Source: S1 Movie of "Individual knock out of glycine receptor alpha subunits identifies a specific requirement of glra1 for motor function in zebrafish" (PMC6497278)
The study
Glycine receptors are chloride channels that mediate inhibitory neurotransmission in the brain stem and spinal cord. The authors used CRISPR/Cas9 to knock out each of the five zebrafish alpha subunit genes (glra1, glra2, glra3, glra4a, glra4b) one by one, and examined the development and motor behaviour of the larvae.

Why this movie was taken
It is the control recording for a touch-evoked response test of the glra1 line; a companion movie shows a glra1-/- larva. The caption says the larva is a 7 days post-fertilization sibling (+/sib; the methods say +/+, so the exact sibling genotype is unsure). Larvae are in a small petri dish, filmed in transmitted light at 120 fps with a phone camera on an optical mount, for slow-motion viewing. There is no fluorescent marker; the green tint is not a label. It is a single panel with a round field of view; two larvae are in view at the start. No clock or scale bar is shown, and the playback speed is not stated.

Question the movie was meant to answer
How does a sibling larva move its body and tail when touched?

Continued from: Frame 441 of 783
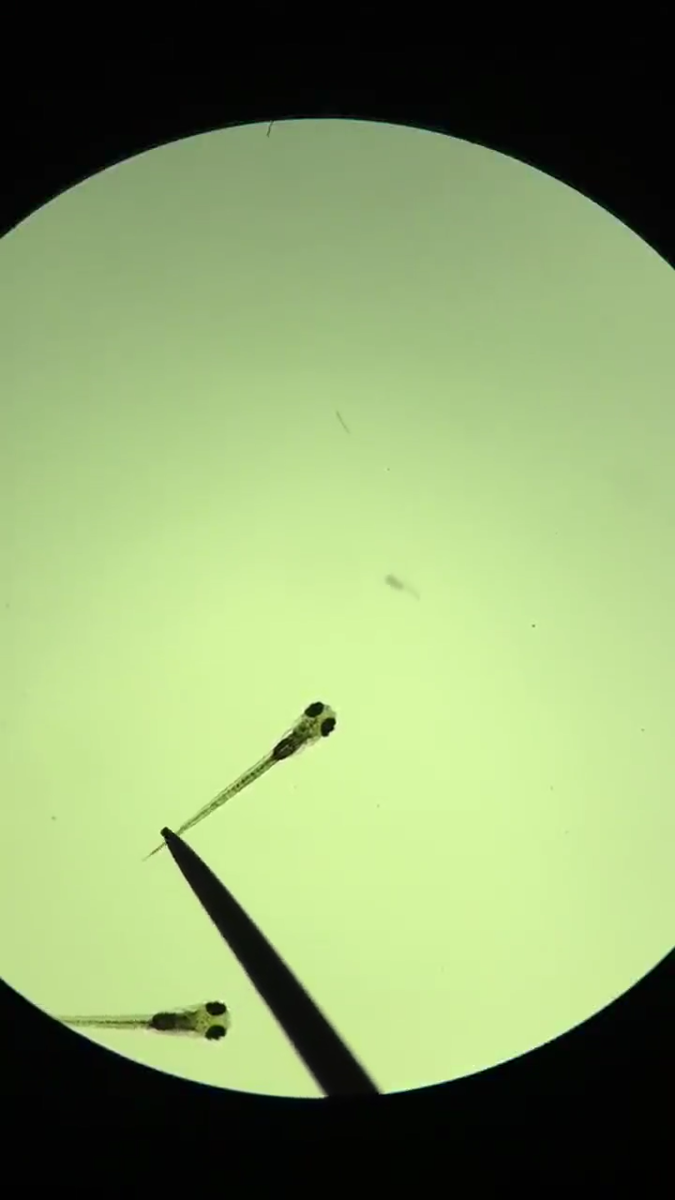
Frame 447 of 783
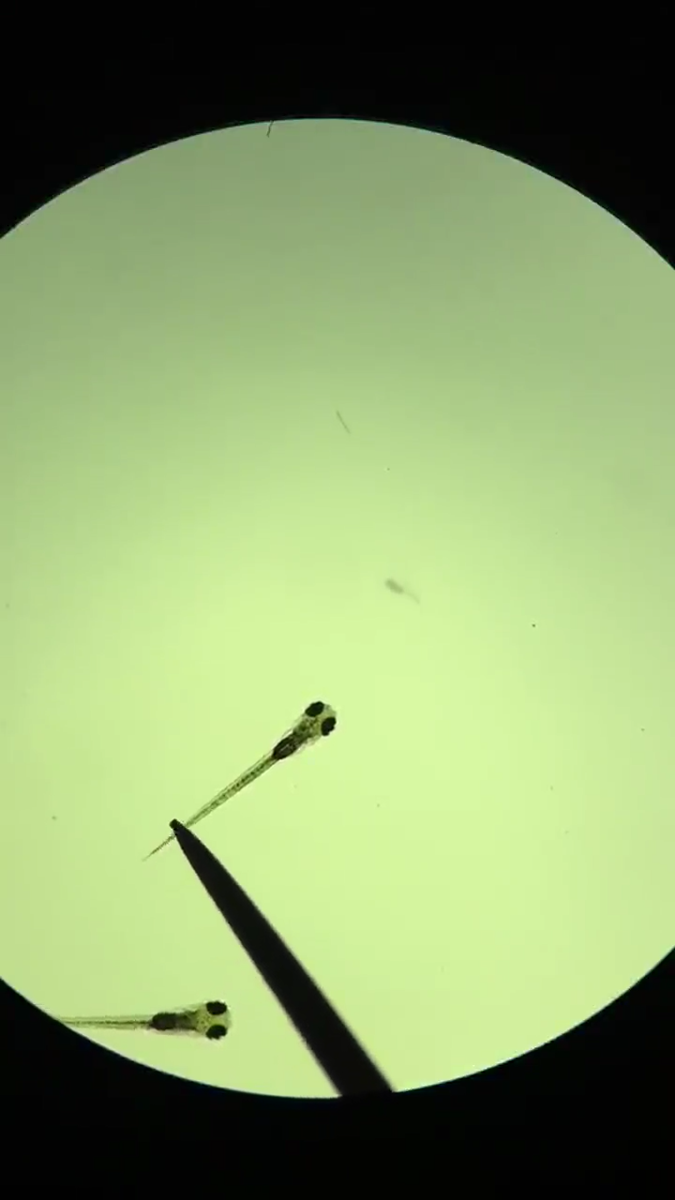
The central larva's motor circuit stays silent, and its tail is still not mechanically coupled to the probe. The tip slides a short way toward the head while lying across the rear of the tail, yet the tail end, trunk and head all keep their positions. A probe pressing on so thin and flexible a tail should drag or dent it, so this adds to the case that the tip lies above or below it, or only grazes the skin. The sensory endings there are then probably deformed too little to bring spinal and hindbrain neurons to threshold.

This interval covers about 25–50 ms, depending on whether each camera image fills two frames or one. That is long enough for many escapes to a strong touch at its start, but not for one to a contact made in the last frame or two. The neighbour also stays at rest. With neither flank contracting, left-right alternation remains untested.

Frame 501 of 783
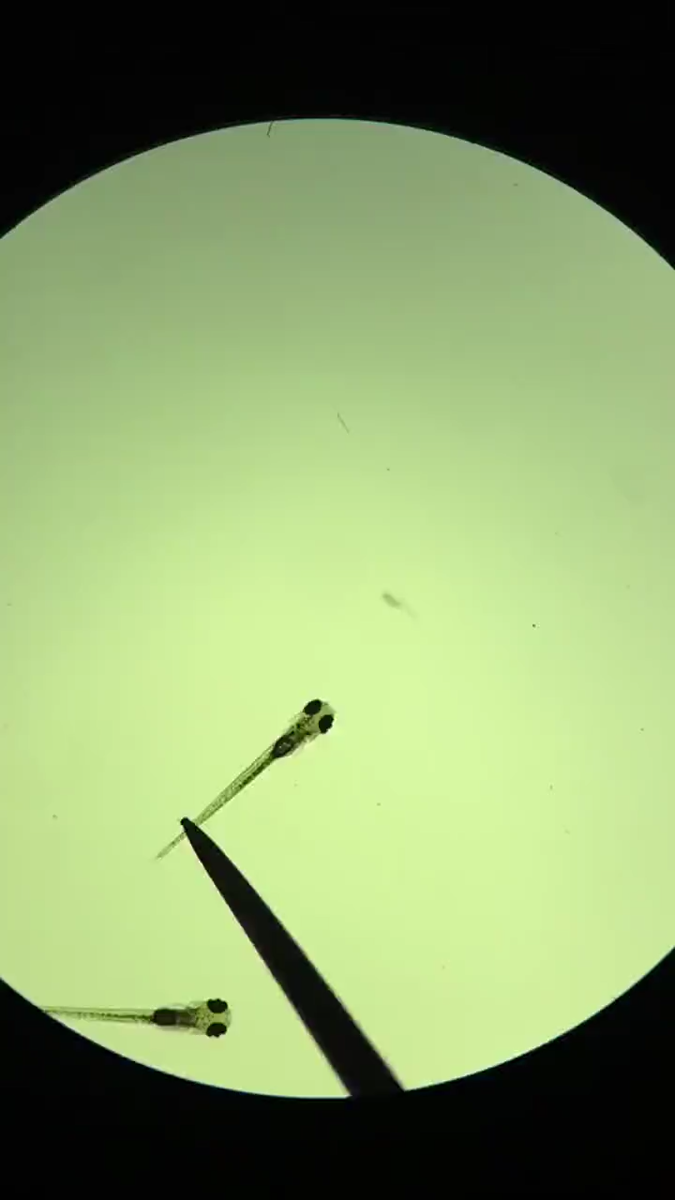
The central larva's motor circuit has still not fired, but its tail is probably now in light contact with the probe. The tip first shifts over the tail while the tail stays put. Over roughly the last 20 frames it slides headward, and the tail end moves with it by a similar amount, about 4–5% of body length and slightly toward the larva's right, while the head barely moves. The trunk outline also widens by about 15%, as if the body is being rolled or tilted. This weakens my earlier view that the probe passes clear of the tail.

Shared water movement no longer explains the shift well, because the neighbour's tail drifts toward its own left over these frames, instead of moving the same way as before.

If the tip is dragging the tail, sensory endings in the skin are probably being deformed, but too gently or slowly to bring the escape circuit to threshold. The tail's movement is gradual and the trunk stays nearly straight, with no C-bend or reversing stroke, so passive displacement fits better than muscle contraction. Left-right alternation remains untested.

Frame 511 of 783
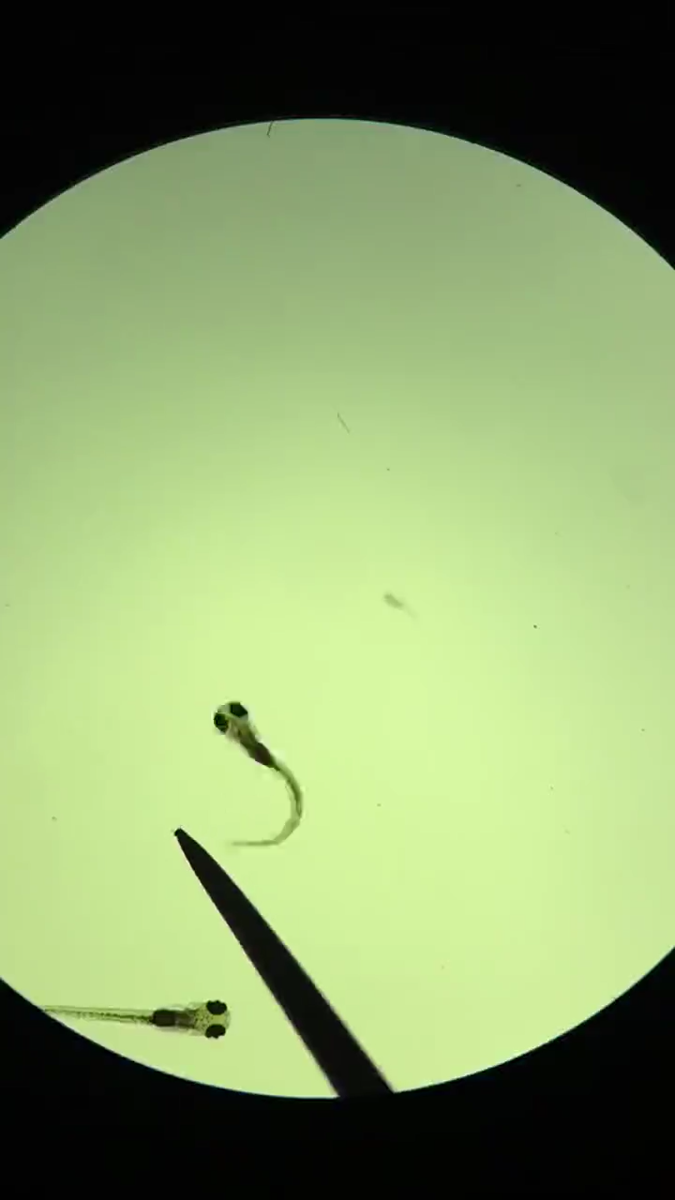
The central larva's escape circuit has fired, giving the first clear active bend of the movie. The body is straight until the head and front trunk turn left while the tail still lies at the probe. By the next fresh image the whole body forms a deep C with the left flank inside, the head has swung by about 85°, and the tail has left the probe. The probe barely moves, backing away slightly, and touches only the tail, so it cannot have pushed the head round. The response also supports real tail contact, perhaps finally strong enough to reach threshold.

In other work, touch can recruit a Mauthner cell or its segmental analogues, depending on age and on where the larva is touched (PMC6449028); the Mauthner axon crosses to drive the opposite flank, so here that would be the right cell. Fresh images appear only every second frame. If the camera took 120 of them per second, the C forms within roughly 10–25 ms, which is compatible with a Mauthner-type C-start but does not identify the cell.

The bend without obvious shortening fits glycinergic inhibition holding back the right flank. Alternation awaits a counterbend. The neighbour stays still.

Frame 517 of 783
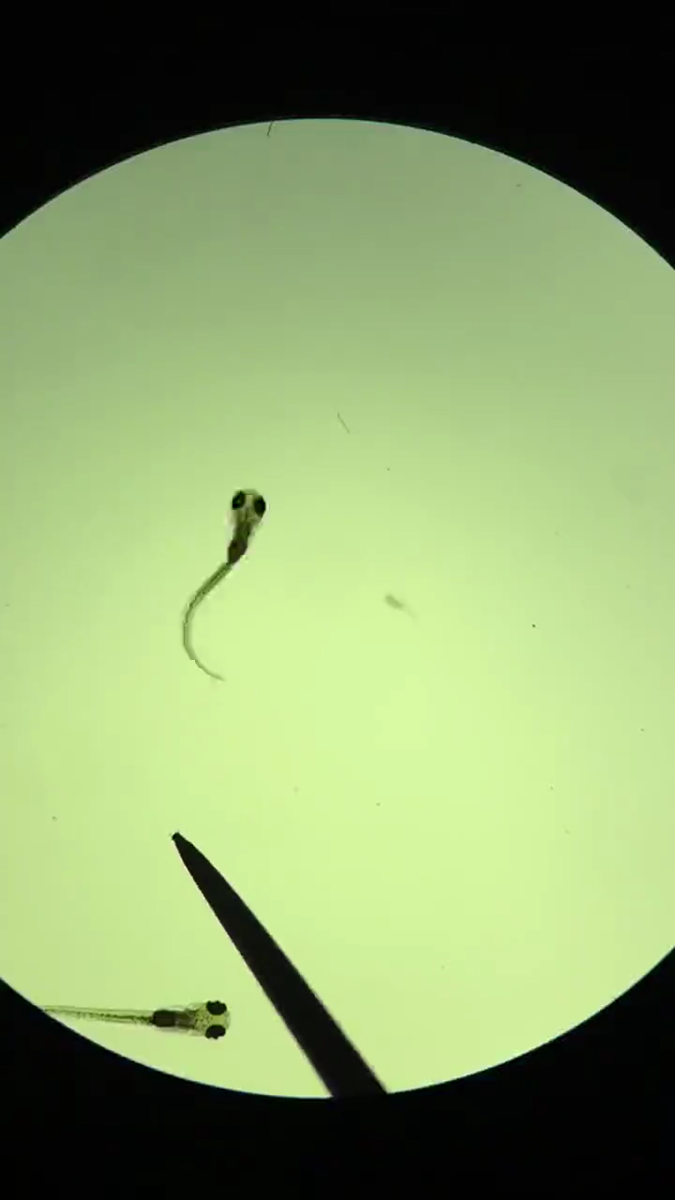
The larva turns its left C-bend into fast swimming: motor drive switches between left and right, giving the first visible left-right alternation. The left bend flips into a counterbend with the right flank inside, then left, then right again, while the head advances by about 0.9 body length away from the probe. With the probe left behind, it cannot be moving the tail; the larva's own muscle must be.

In other work, commissural glycinergic neurons silence one side while excitatory interneurons drive motor neurons on the other. The rear body turns by about 70–85° each way and the body's midline keeps about its resting length, which fits working inhibition, though glra1's own contribution is untested here.

Each fresh image lasts about two frames and shows the opposite bend to the one before, so strokes may be missed. Taken at face value, the tail beats at about 60 per second if the camera recorded 120 images per second, or half that if each frame is 1/120 s. Escape swimming in other work can exceed 60 per second (PMC11407768). The neighbour stays still.

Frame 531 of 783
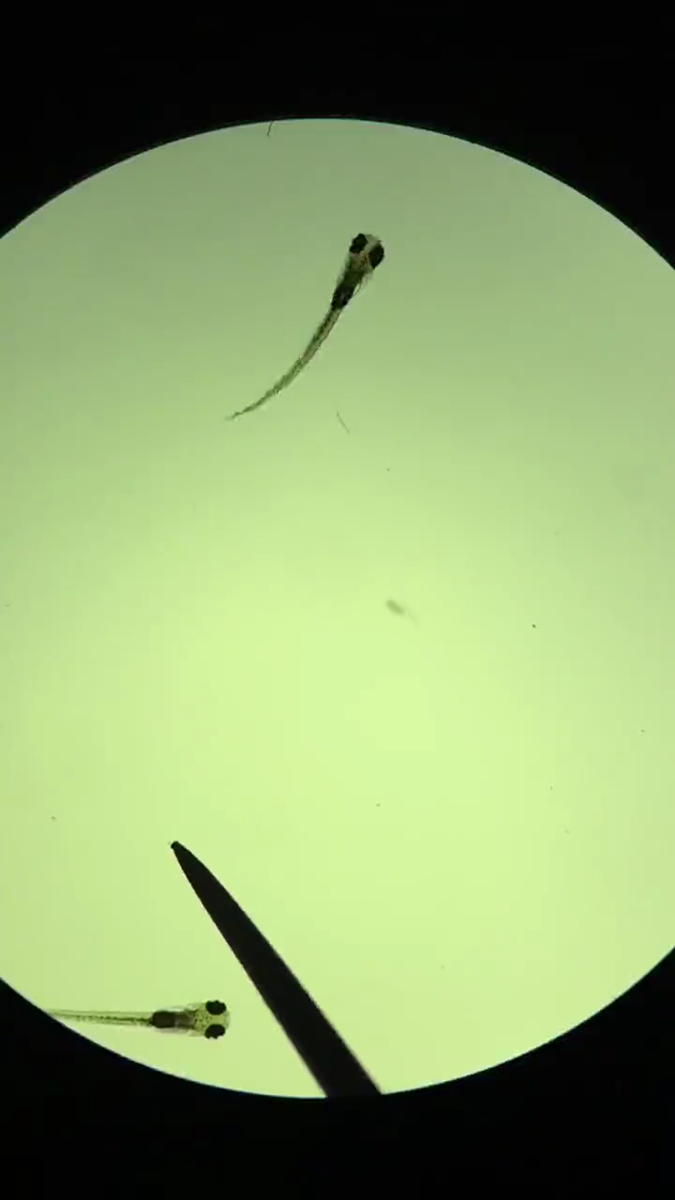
The larva completes the strongest part of its escape, and its swimming circuit winds down from fast, large strokes to slower, weaker ones. At first the bend still reverses with every fresh image, left, right, left. The body then takes an S shape, the front bent right while the tail end still curves slightly left, as expected when motor drive travels tailward with a delay. One more deep right bend of the rear body follows, then a shallow left one. The last half-strokes therefore take about twice as long as the first, and the rear bend falls from about 75° to 25°.

Propulsion falls too: the head advances nearly 0.9 body length in the first half of the interval but only about a third in the second, while turning slightly to its right. In other work, fast evoked swimming of 50–65 beats per second gives way to 25–35 per second, with different spinal neurons active (PMC6531463); a similar shift probably happens here, although strokes can be missed between images.

Alternation persists without obvious shortening, consistent with working cross-midline glycinergic inhibition. The neighbour stays at rest.

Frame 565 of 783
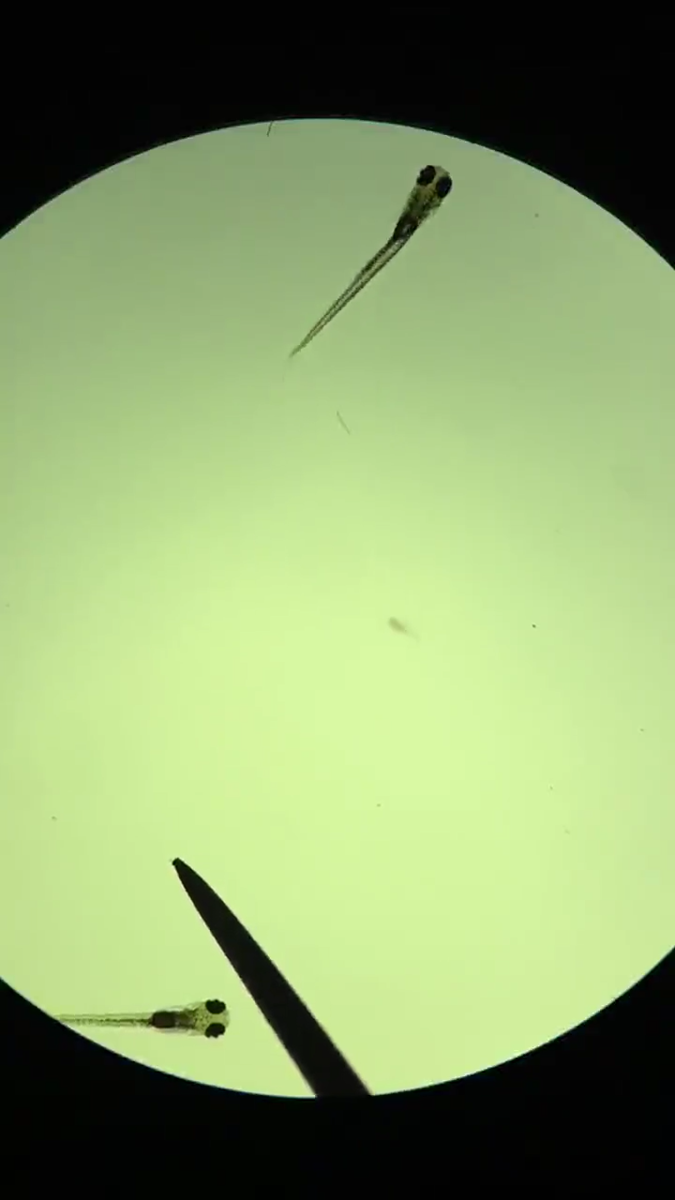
The larva ends its escape bout: the swimming circuit stops producing strong alternating strokes, and the animal coasts to a near standstill. The remaining left-sided tail bend opens within about six frames, and after that the tail is almost straight. The head advances about 0.4 body length in all, but more than a third of that comes in the first six frames, and each later step is mostly shorter. No further stroke accompanies this smooth slowing, so it fits a passive glide, because water drag stops so small a body soon after thrust ends.

In other work, a bout ends as excitatory drive from reticulospinal and spinal V2a neurons fades; that is probably happening here. Relaxing without obvious shortening or a stuck bend fits normal inhibitory control, but with both flanks nearly quiet it is weak evidence about glycine receptors. The slight leftward angle of the head on the tail could be residual muscle tone or steering.

The neighbour stays at rest, its tail drifting only slightly.

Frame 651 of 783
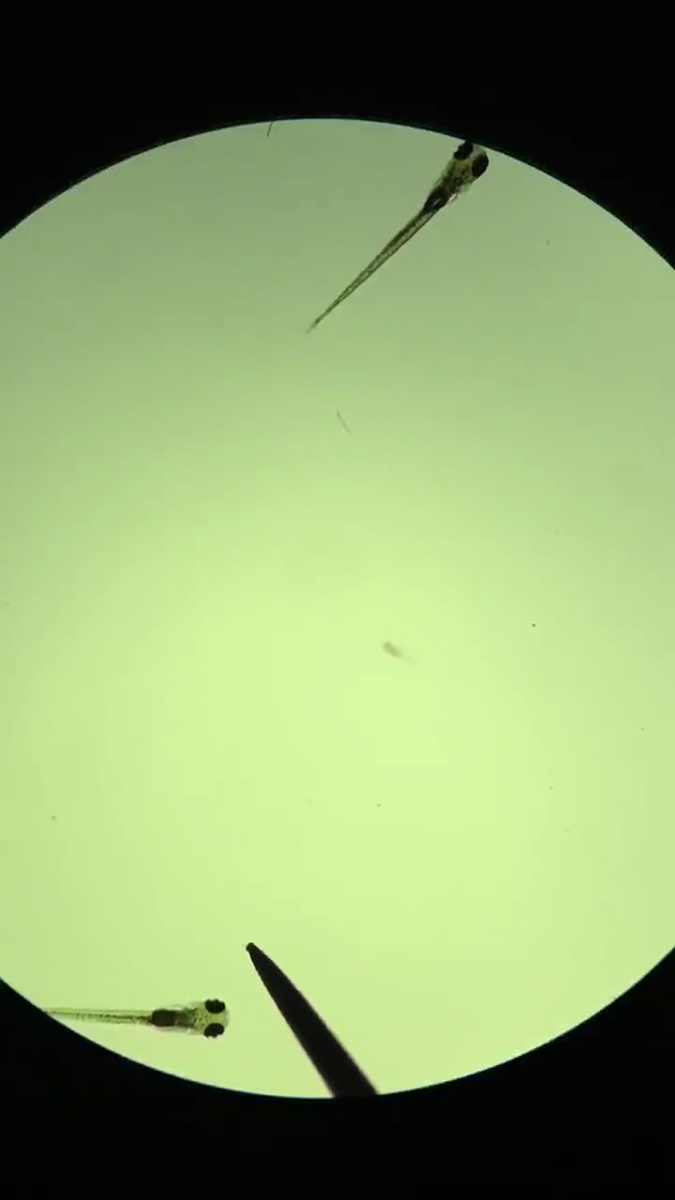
The larva has finished its escape, and its swimming circuit is now quiet: no C-bend or alternating tail stroke appears. It creeps only about one-sixth of a body length, fastest at the start, and its head reaches the field edge. The slight leftward angle between head and tail narrows a little, from about 7° to 4°, so any residual left-sided muscle tone may be fading.

This interval lasts about 0.35–0.7 s, depending on whether each camera image fills two frames or one. Drag should stop a millimetre-scale body sooner, so a glide explains only the beginning. Later movement has a sideways component, which suggests water drift, perhaps with weak pectoral-fin strokes too fine to resolve. Nearby suspended material moves differently, so drift is not certain.

The neighbour remains at rest as the probe withdraws past its head; only its tail pivots slowly leftward, probably passively. The tested sibling shows no visible stiffness during this rest, consistent with intact inhibitory control, but quiet flanks do not test glycine receptors directly.

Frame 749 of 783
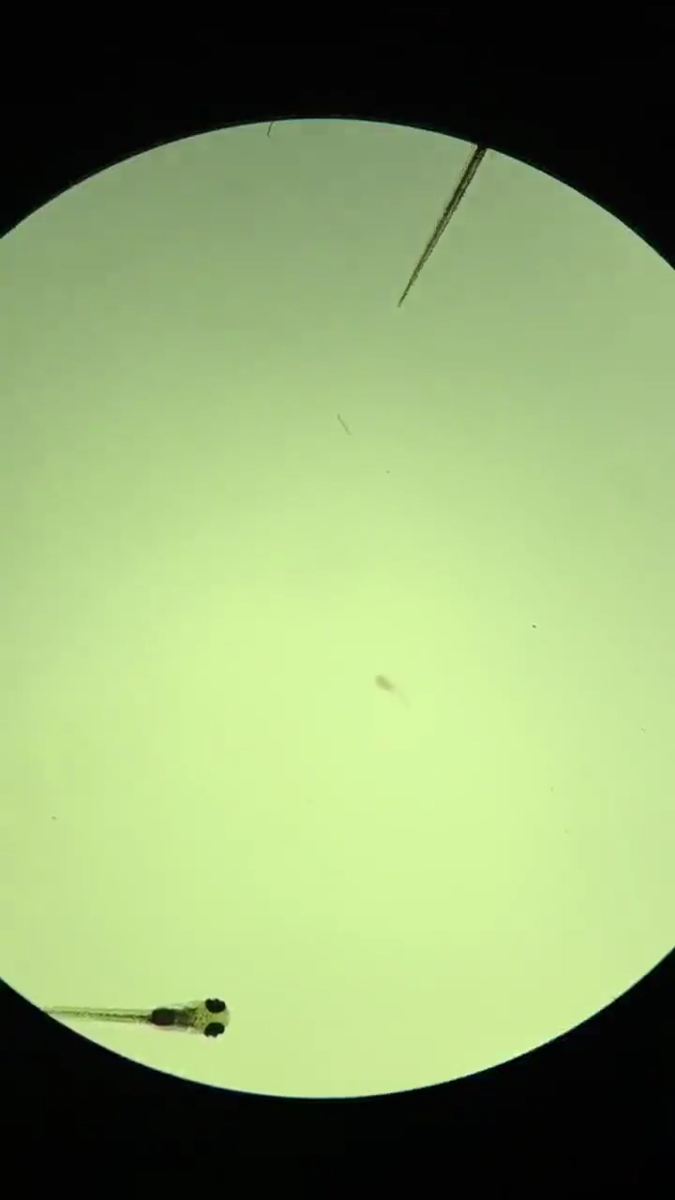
The larva's motor circuit fires again, producing a second, gentler swim bout with no probe touching it. The body is still nearly straight as the probe withdraws near the other larva. The tail then beats left and right through about two and a half cycles over some 30 frames: left bends peak three times, at roughly 70°, 55° and 40°, with smaller right bends between, and S shapes show motor drive travelling tailward. The body then straightens, with the head beyond the field edge.

A cycle takes about 11 frames, or 11–22 beats per second depending on the time base, far slower than the escape. The bout moves the larva only about a third of a body length, with bending mostly in the tail. The right pectoral fin swings out during left bends and folds back between them. In other work, each fin opens when the tail bends to the opposite side in slow swimming but stays folded in fast escape swimming (PMC3281131). Slower motor neurons therefore probably drive this bout, rather than the Mauthner escape pathway. It may be spontaneous; vibration or unseen contact ahead could also trigger it.

Renewed alternation and relaxation fit working glycinergic inhibition. The neighbour stays still.

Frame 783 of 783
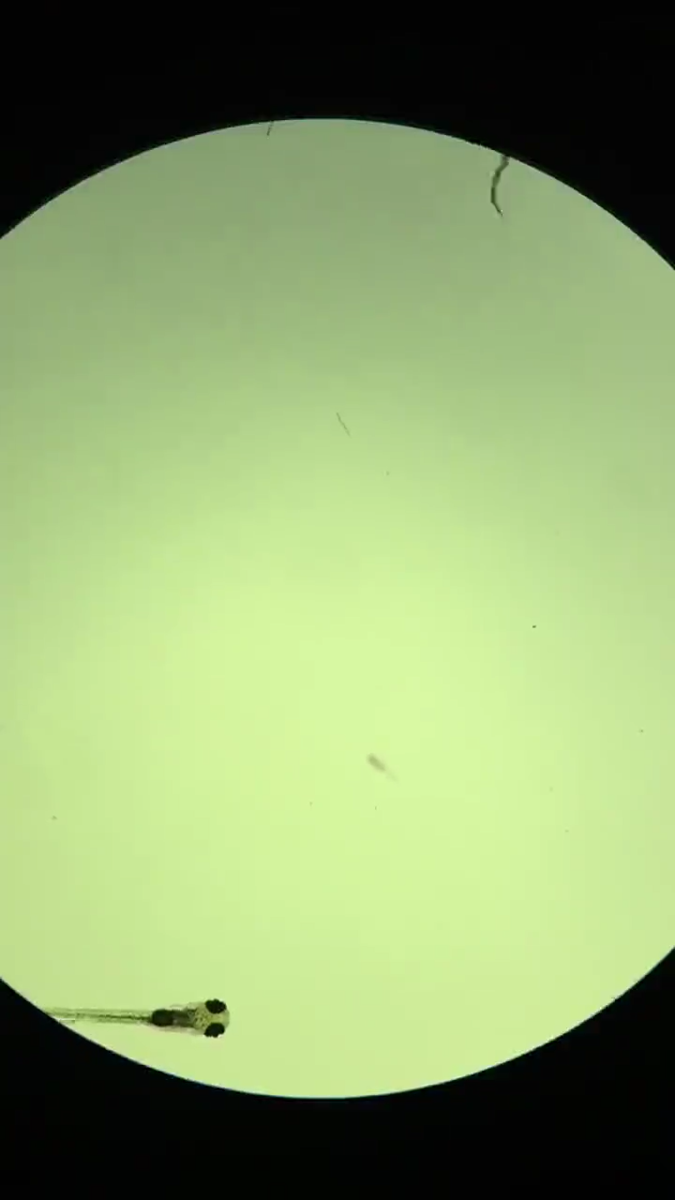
The larva's spinal circuit becomes active again, driving a third, abrupt burst of tail bending that carries it further out of view. After a pause with only slight passive-looking drift, the visible tail bends strongly left, then strongly right, then left again in three successive fresh images, and most of it leaves the field. Left-right alternation is therefore clear. The reversals come as fast as in the touch-evoked escape, so this is more vigorous than the previous slow bout. It then straightens, holds still briefly, and bends right again as the movie ends, probably the start of a further bout.

Such intermittent swimming is usual for larvae at this age and may be spontaneous, although the head is hidden and could have met something that startled it. Straightening between the bursts shows that neither flank's contraction locks.

The neighbour stays at rest, so common vibration is a less likely trigger. Overall, the sibling answers tail touch with a deep bend, alternating strokes and relaxation, as expected with working glycinergic inhibition, but glra1's own role requires the mutant comparison.

